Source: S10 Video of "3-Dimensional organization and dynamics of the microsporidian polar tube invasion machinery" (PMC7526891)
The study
The authors use serial block-face electron microscopy and high-speed light microscopy to study the polar tube (PT), a long thin tube coiled inside the spores of microsporidia (intracellular parasites) and fired out during germination to deliver the spore's contents to a host cell.

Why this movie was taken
To follow nuclear material in the spore body during germination. Intact Anncaliia algerae spores, a species known to have two nuclei, were pre-stained with the DNA dye NucBlue, placed in germination buffer (pH 9.0, 100 mM KCl) and filmed in vitro on a poly-L-lysine-coated slide, with no host cells. Fluorescence and transmitted light are recorded together in a single greyscale channel: NucBlue (bright) reports DNA, and transmitted light shows the PT. Single panel, 60x objective, about 28 frames per second (36 ms apart); printed clock in seconds, scale bar 10 µm. The file opens with a title card. What clock zero corresponds to is not stated.

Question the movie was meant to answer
What do the nuclei do inside the spore during germination, and how does this relate in time to PT firing?

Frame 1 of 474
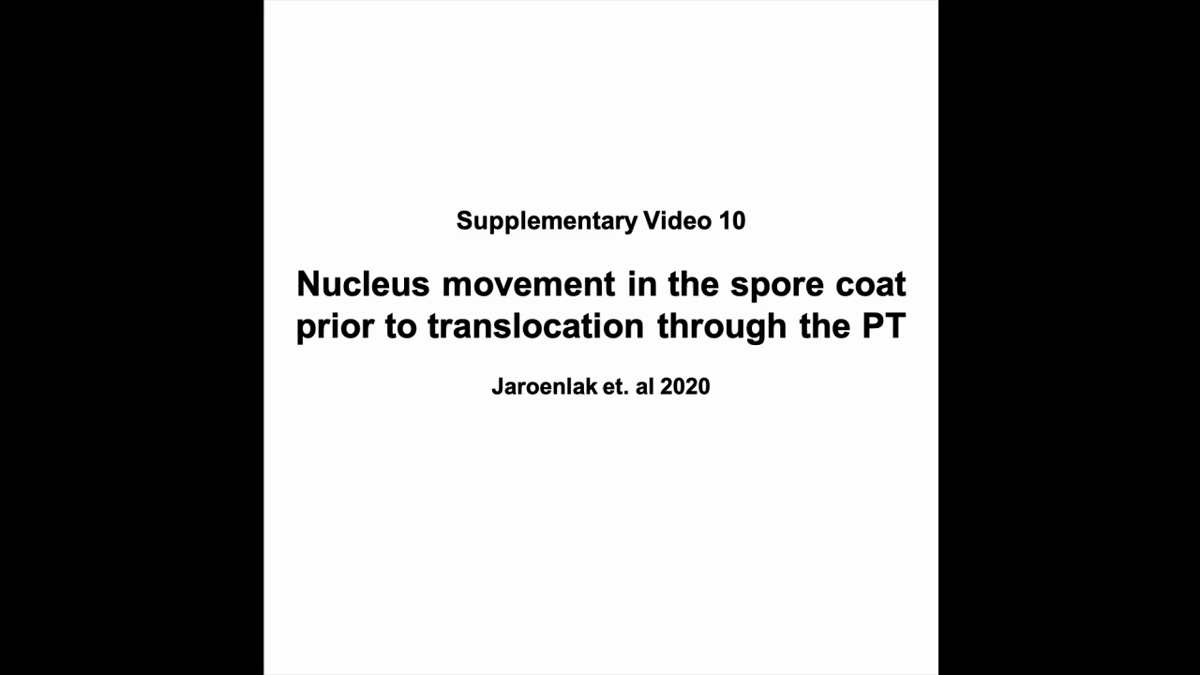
Each *Anncaliia algerae* spore is a dormant infectious cell sealed inside a rigid protein-and-chitin coat. It holds two nuclei, sporoplasm, a posterior vacuole, and a polar tube anchored at the anterior end and coiled around the contents. From other work, germination is thought to raise the osmotic pressure inside the spore, perhaps with the vacuole swelling, until the tube bursts through the thin anterior coat and everts. It extends to many times the spore's length, typically within a second or so, and the sporoplasm and nuclei then squeeze through a bore much narrower than a resting nucleus, so the nuclei must deform strongly.

Here alkaline, potassium-rich buffer replaces the natural trigger, and no host cell is present to receive the cargo. NucBlue reports where the DNA is while transmitted light shows the tube, so the experiment can test whether the nuclei shift before firing, during it, or only once the tube is out. It cannot show the vacuole or the pressure directly.

The spore's state is still unknown, because this frame is only a title card. Its wording, nuclear movement in the spore coat "prior to translocation through the PT", is the authors' conclusion, which the coming frames must support.

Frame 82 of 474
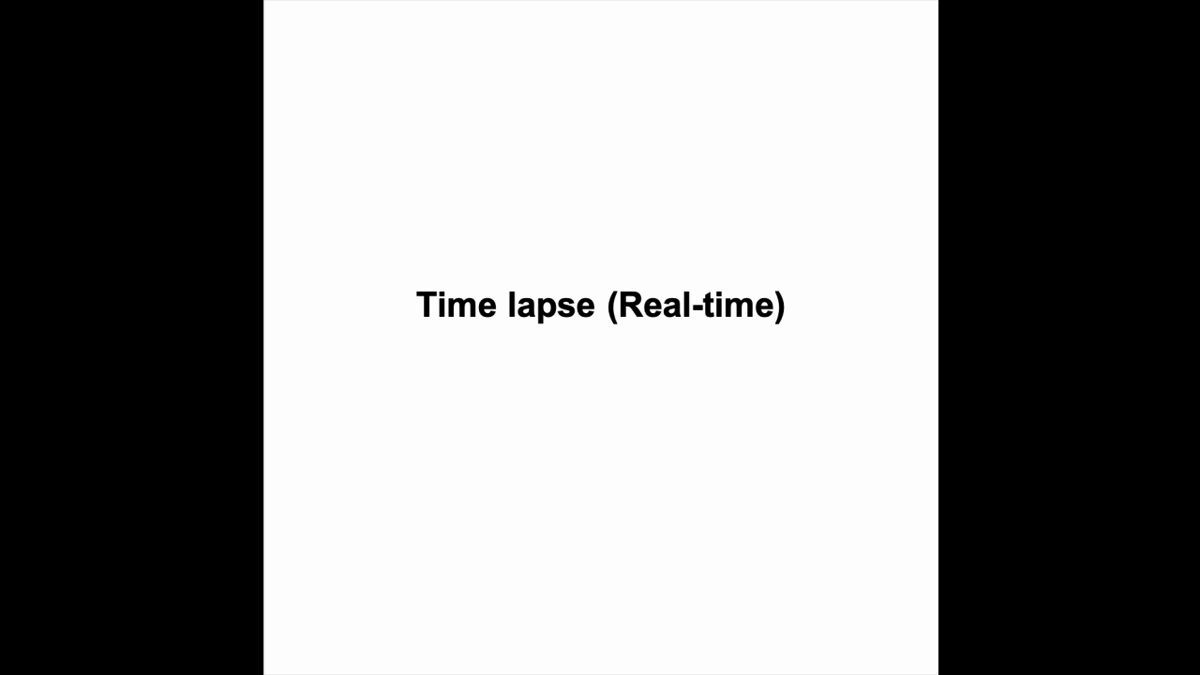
The spores are still out of view, so nothing can be said yet about the nuclei or the polar tube; this is a second title card, and the interval carries no biological time. What it adds is that the coming sequence plays at real speed, so the pace of any nuclear shift or tube firing will be the spore's own.

That matters because germination is a fast mechanical process. If, as other work suggests, the tube extends within about a second, sampling every 36 ms would give a few dozen frames across firing, enough to order a nuclear displacement against tube emergence unless the two fall within one or two frames of each other. The printed clock, once it appears, should be used for that ordering, although its zero need not mark when the spore met the germination buffer.

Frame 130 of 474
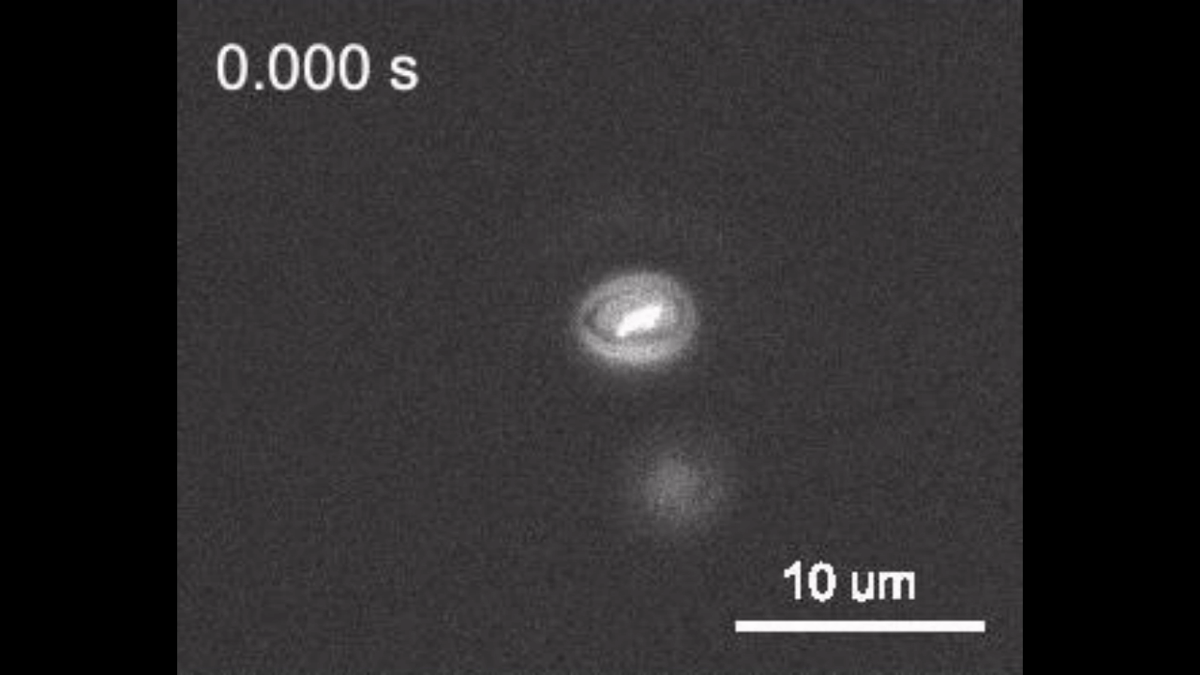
The spore is still closed and loaded: no polar tube projects from its coat at clock zero, and its DNA lies inside. NucBlue marks one compact, slanted bar about 2 µm long and under 1 µm wide, near the middle of a spore roughly 5 by 4 µm. *Anncaliia* nuclei are known to sit pressed together as a diplokaryon, so the bar is probably both nuclei side by side, too close to resolve here, though one nucleus could be hidden behind the other.

The banding around the DNA probably comes from the coat and the packed contents, perhaps including tube coils, but it cannot be assigned in this mixed signal. The anterior pole cannot be identified yet either; the site of tube exit should reveal it.

This gives the pre-firing reference position, although the spore may already be responding to the buffer. The blurred neighbour is probably another spore out of focus.

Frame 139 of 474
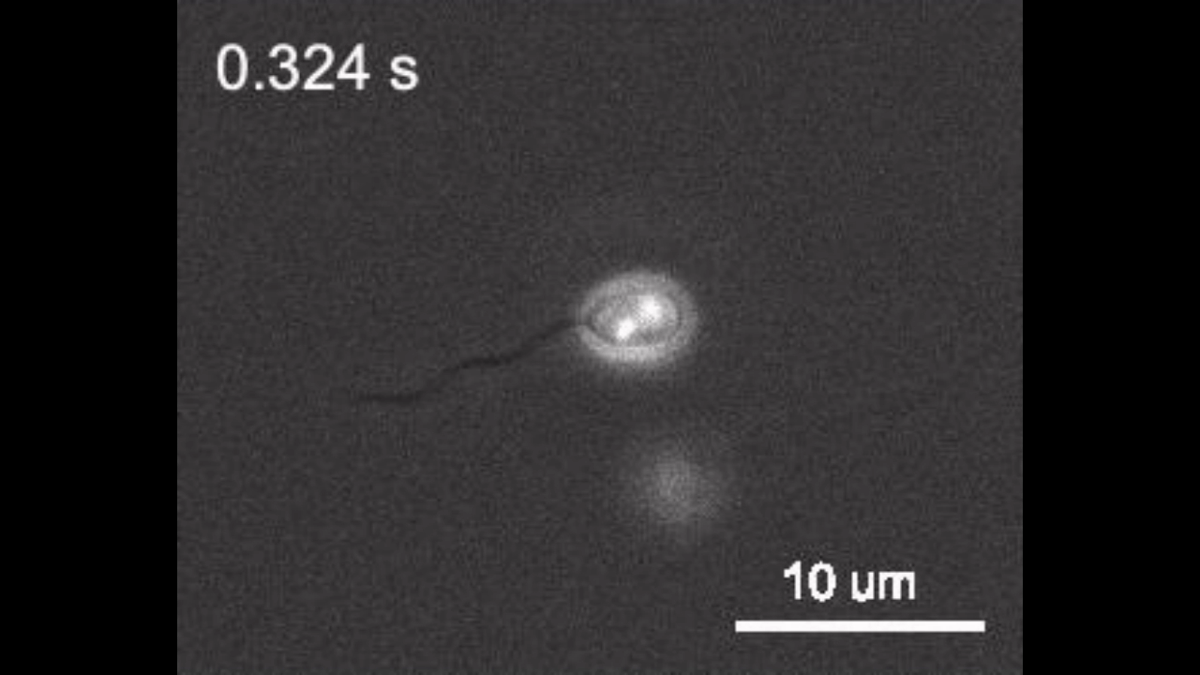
The spore has fired: its polar tube bursts through the coat at one end, which marks the anterior pole. The tube is absent at 0.180 s but about 4 µm long at 0.216 s, and it reaches roughly 10 µm by 0.324 s. That means at least about 100 µm/s at first, then about 50 µm/s on average with uneven steps, counting only the in-focus length. Such an abrupt start fits stored pressure suddenly released, though pressure itself is not visible and the interval is too short to say whether drag slows the tube.

The nuclei respond almost at once. The NucBlue bar stays single until 0.180 s, pinches into two lobes as the tube appears, and becomes two spots about 1.2 µm apart, supporting the paired-nuclei reading. The two spots still span almost the same length as the original bar, so the nuclei have loosened or rounded up more than they have been pulled apart, perhaps as uncoiling tube disturbs the packed contents; tilt or a focus shift could contribute. No DNA is visible in the tube, so the nuclei rearrange during firing, with no clear shift before it, while both remain inside the spore.

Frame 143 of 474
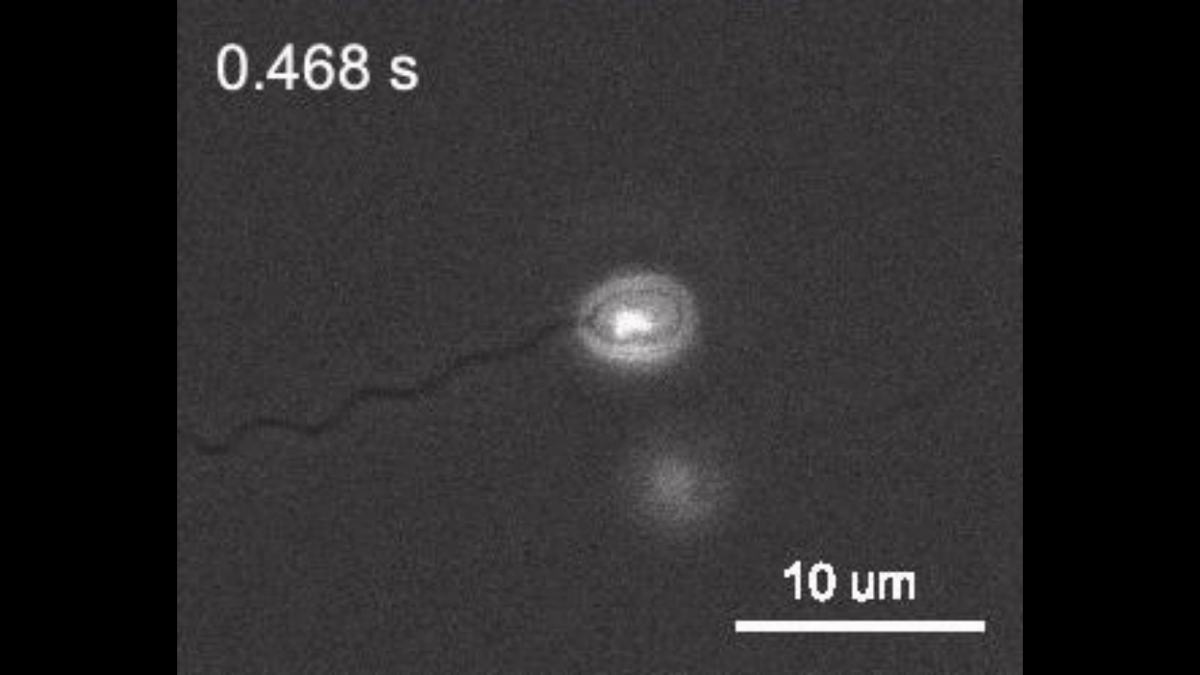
The polar tube keeps extending while both nuclei remain in the spore, with their DNA gathering back together. The tube's visible reach grows from about 10 to 17 µm by 0.432 s, roughly 65 to 70 µm/s, after which its tip is at or beyond the field edge. Bends already laid down near the spore stay in place as new length appears beyond them, as expected if the tube everts at its tip.

The two NucBlue spots become linked by 0.396 s, form a slanted bar by 0.432 s, and at 0.468 s make one compact, irregular mass near where the more anterior spot lay. The rear nucleus has probably shifted forward, pushed by repacking contents or a swelling vacuole, or drawn by flow toward the tube; rotation could also overlap the two. The coat shows no obvious collapse, and no DNA is visible in the tube.

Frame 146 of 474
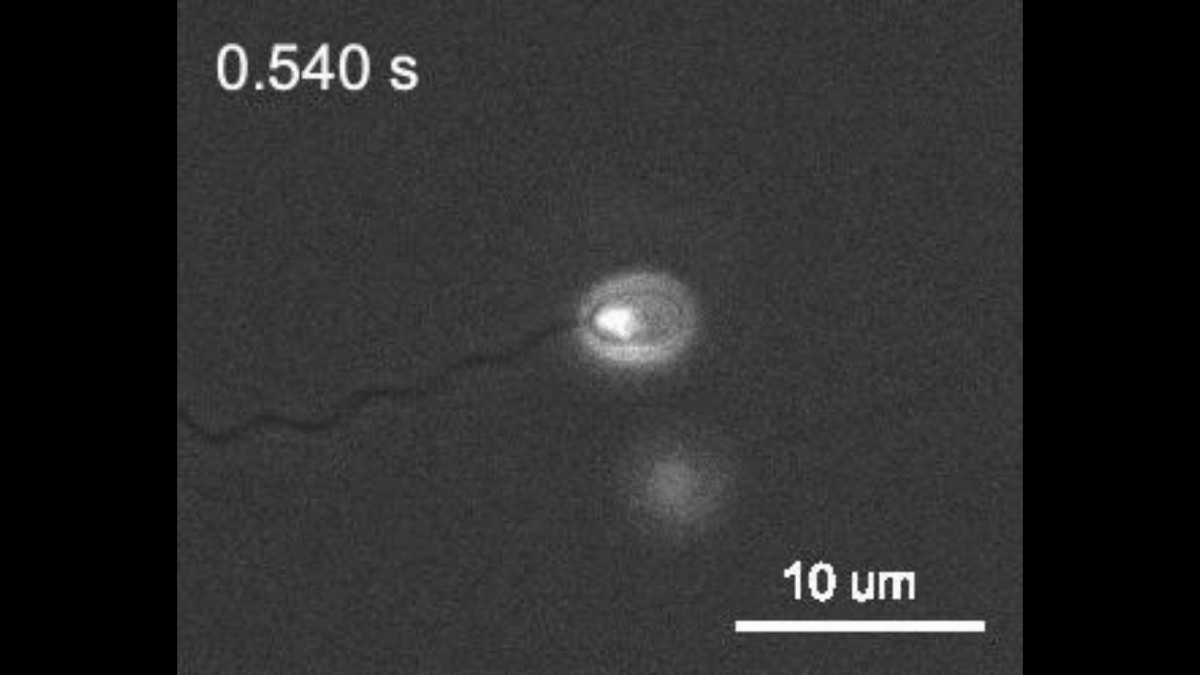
Both nuclei, still packed together, now move to the anterior end of the spore, where the polar tube begins. The NucBlue mass moves little up to 0.504 s, then jumps about 0.5 µm forward by 0.540 s (roughly 15 µm/s). It becomes a blunt wedge with its front edge close to the tube's exit. This net forward shift well after firing makes a staging step before translocation more convincing, and no DNA is visible in the tube yet.

A rounded, dimmer area now lies behind the DNA. It could be a swelling posterior vacuole pushing the contents forward, but flow into the tube would also draw the nuclei this way, and the vacuole is unlabelled. The coat keeps its outline, so coat contraction is an unlikely driver.

The tube's bends hold their places, within about 0.1 µm, along all but the most distant stretch, so the nuclear jump is not accompanied by visible straightening of the tube. Its tip is out of view, so continued extension cannot be judged.

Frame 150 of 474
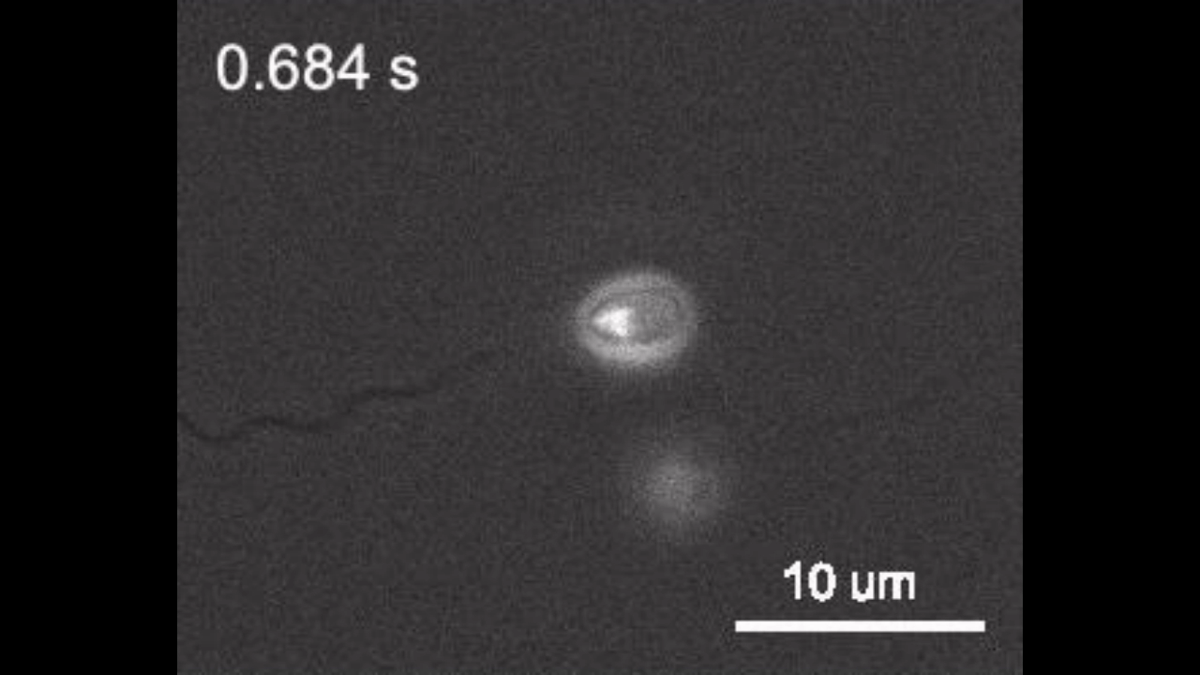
The nuclei are held at the anterior end of the spore and reshaped there, and their DNA is probably already starting to enter the tube. The front of the NucBlue mass stays about 0.8 to 0.9 µm inside the coat's outer edge from 0.540 to 0.684 s, while the blunt wedge sharpens into an arrowhead pointing at the tube's base. Over the same interval the mass loses about a third of its bright signal, so the front stands still while material is being lost. A thin, tapering boundary encloses the DNA, suggesting that the contents are funnelling toward the tube entrance. The rounded, dimmer area still presses close behind, which fits a vacuole pushing from the rear, though suction from flow into the tube could mould the same shape.

The tube's dark first 3 µm or so is lost from 0.648 s onward because faint extra light appears along it, beginning next to the coat and reaching about 4 µm by 0.684 s. This most likely marks the leading DNA inside the tube, although so close to the spore some glow from the DNA mass could contribute. Farther bends stay dark and in place.

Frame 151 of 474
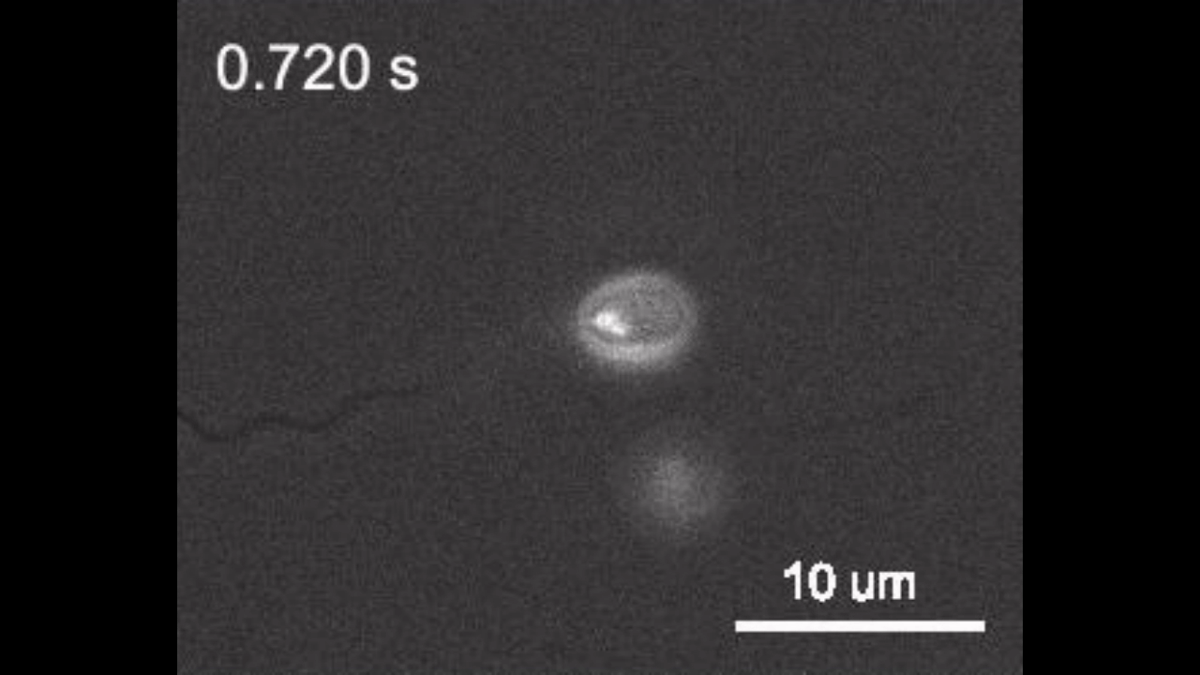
The nuclei are now being drawn out of the spore: DNA streams into the polar tube as the mass at the anterior end narrows. In a single 36 ms step the broad back of the NucBlue arrowhead is lost, leaving a compact bright front with a narrower tail slanting back along one side of the spore. The front edge stays roughly 0.8 µm inside the coat, so the mass is feeding from behind into a fixed opening. At the same moment a faint, diffuse streak brightens along the tube's path and its leading end advances from about 4 to 7 µm from the coat, roughly 80 µm/s.

This streak replaces the tube's dark line. Loss of focus alone would blur that line away without adding light, so emission from NucBlue in the cargo is the better explanation. Its breadth suggests that this stretch is slightly out of focus, so single nuclei cannot be told apart.

The rounded, dimmer area now occupies the space the broad back left. A vacuole expanding inside an unchanged coat would press the nuclei forward like this, though the same space would be refilled if fluid entered as cytoplasm drained. The front and tail could be the two nuclei lining up one behind the other, but rotation would look similar.

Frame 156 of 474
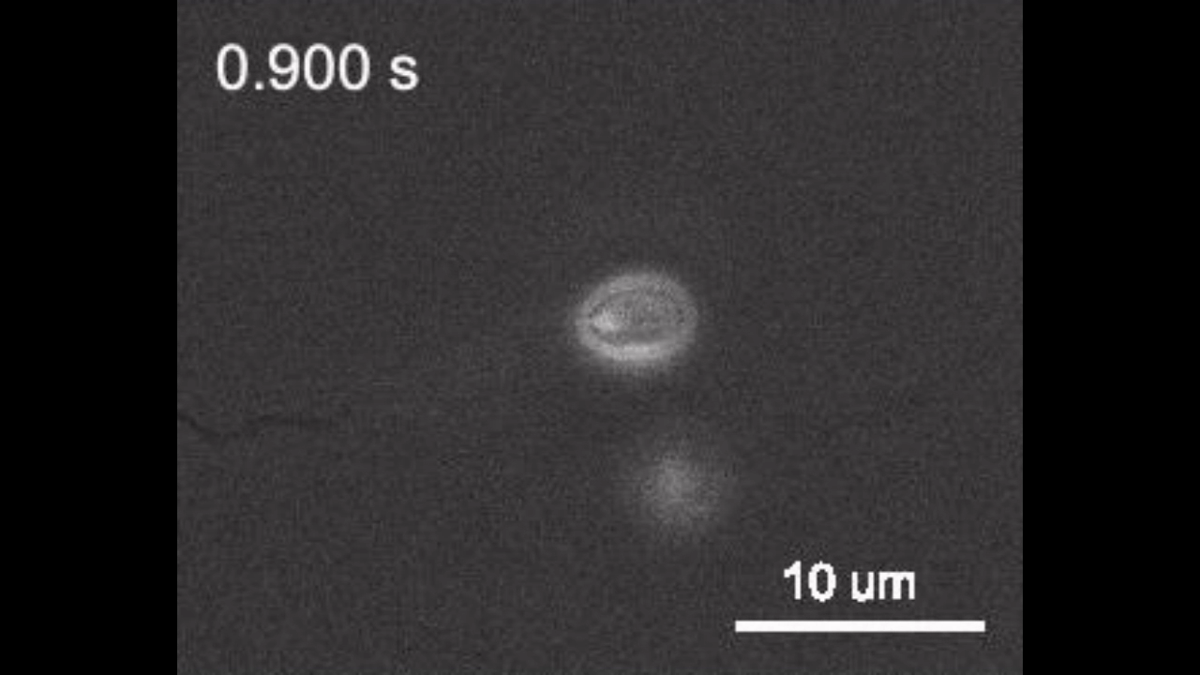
The nuclei are leaving the spore, draining gradually through the anterior exit into the polar tube rather than popping out whole. Between 0.720 and 0.900 s the NucBlue mass loses its rear tail, shrinks from about 1.5 to 0.8 µm long and dims step by step, while its front stays near the tube's base. Shrinkage from the rear against a fixed front is what feeding into a narrow bore would produce. Over the same interval the faint NucBlue streak along the tube lengthens from about 7 to 10 µm from the coat. DNA signal falling in the spore while light is gained along the tube supports transfer, and the steady brightness of the neighbouring spore argues against bleaching or a lamp change.

The streak's leading end moves more slowly than at entry, about 15 µm/s on average. The stream may be slowing, or its front may thin below detection as the DNA is stretched. In another *A. algerae* germination filmed for the same study, NucBlue forms a streak some 20 to 35 µm long inside the tube, so strong stretching is expected.

The rounded, dimmer area keeps filling the space behind, within a boundary that tapers to the exit, and the coat holds its outline. This still fits an expanding vacuole displacing the cargo, without excluding fluid refilling the space.

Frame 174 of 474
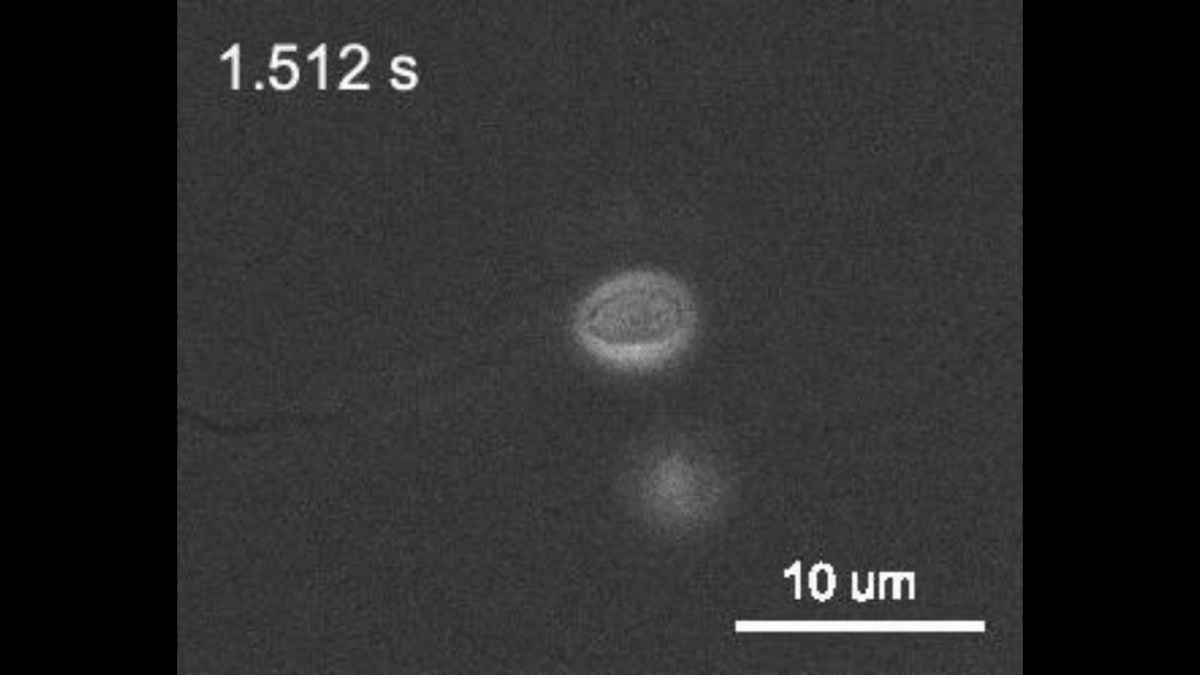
The nuclei have very probably finished leaving the spore. The small NucBlue spot that remained at the anterior exit at 0.900 s is smaller and dimmer by 1.008 s, only a trace at 1.116 s, and merges into the background at about 1.3 s. The coat and the neighbouring spore stay about as bright and as sharp, which makes bleaching or a general loss of focus less likely. The spore body therefore takes about 1 s after the tube emerges to lose its DNA, most of it within the first 0.7 s.

The faint NucBlue streak along the tube reaches about 12 µm from the coat by 1.15 s, while its part nearest the spore dims, so the labelled cargo has shifted down the tube. The stretch beyond about 13 µm never brightens clearly. DNA may remain strung out in the nearer part, or travel on too thinly spread to detect, so delivery at the tip cannot be judged.

The emptied spore does not collapse. The rounded area fills most of the interior, inside a boundary still tapering toward the exit. An expanded vacuole would replace the lost cargo this way, but inflowing fluid could too. The distant tube bends flatten slightly, perhaps as tension or flow changes, or as the tube drifts.

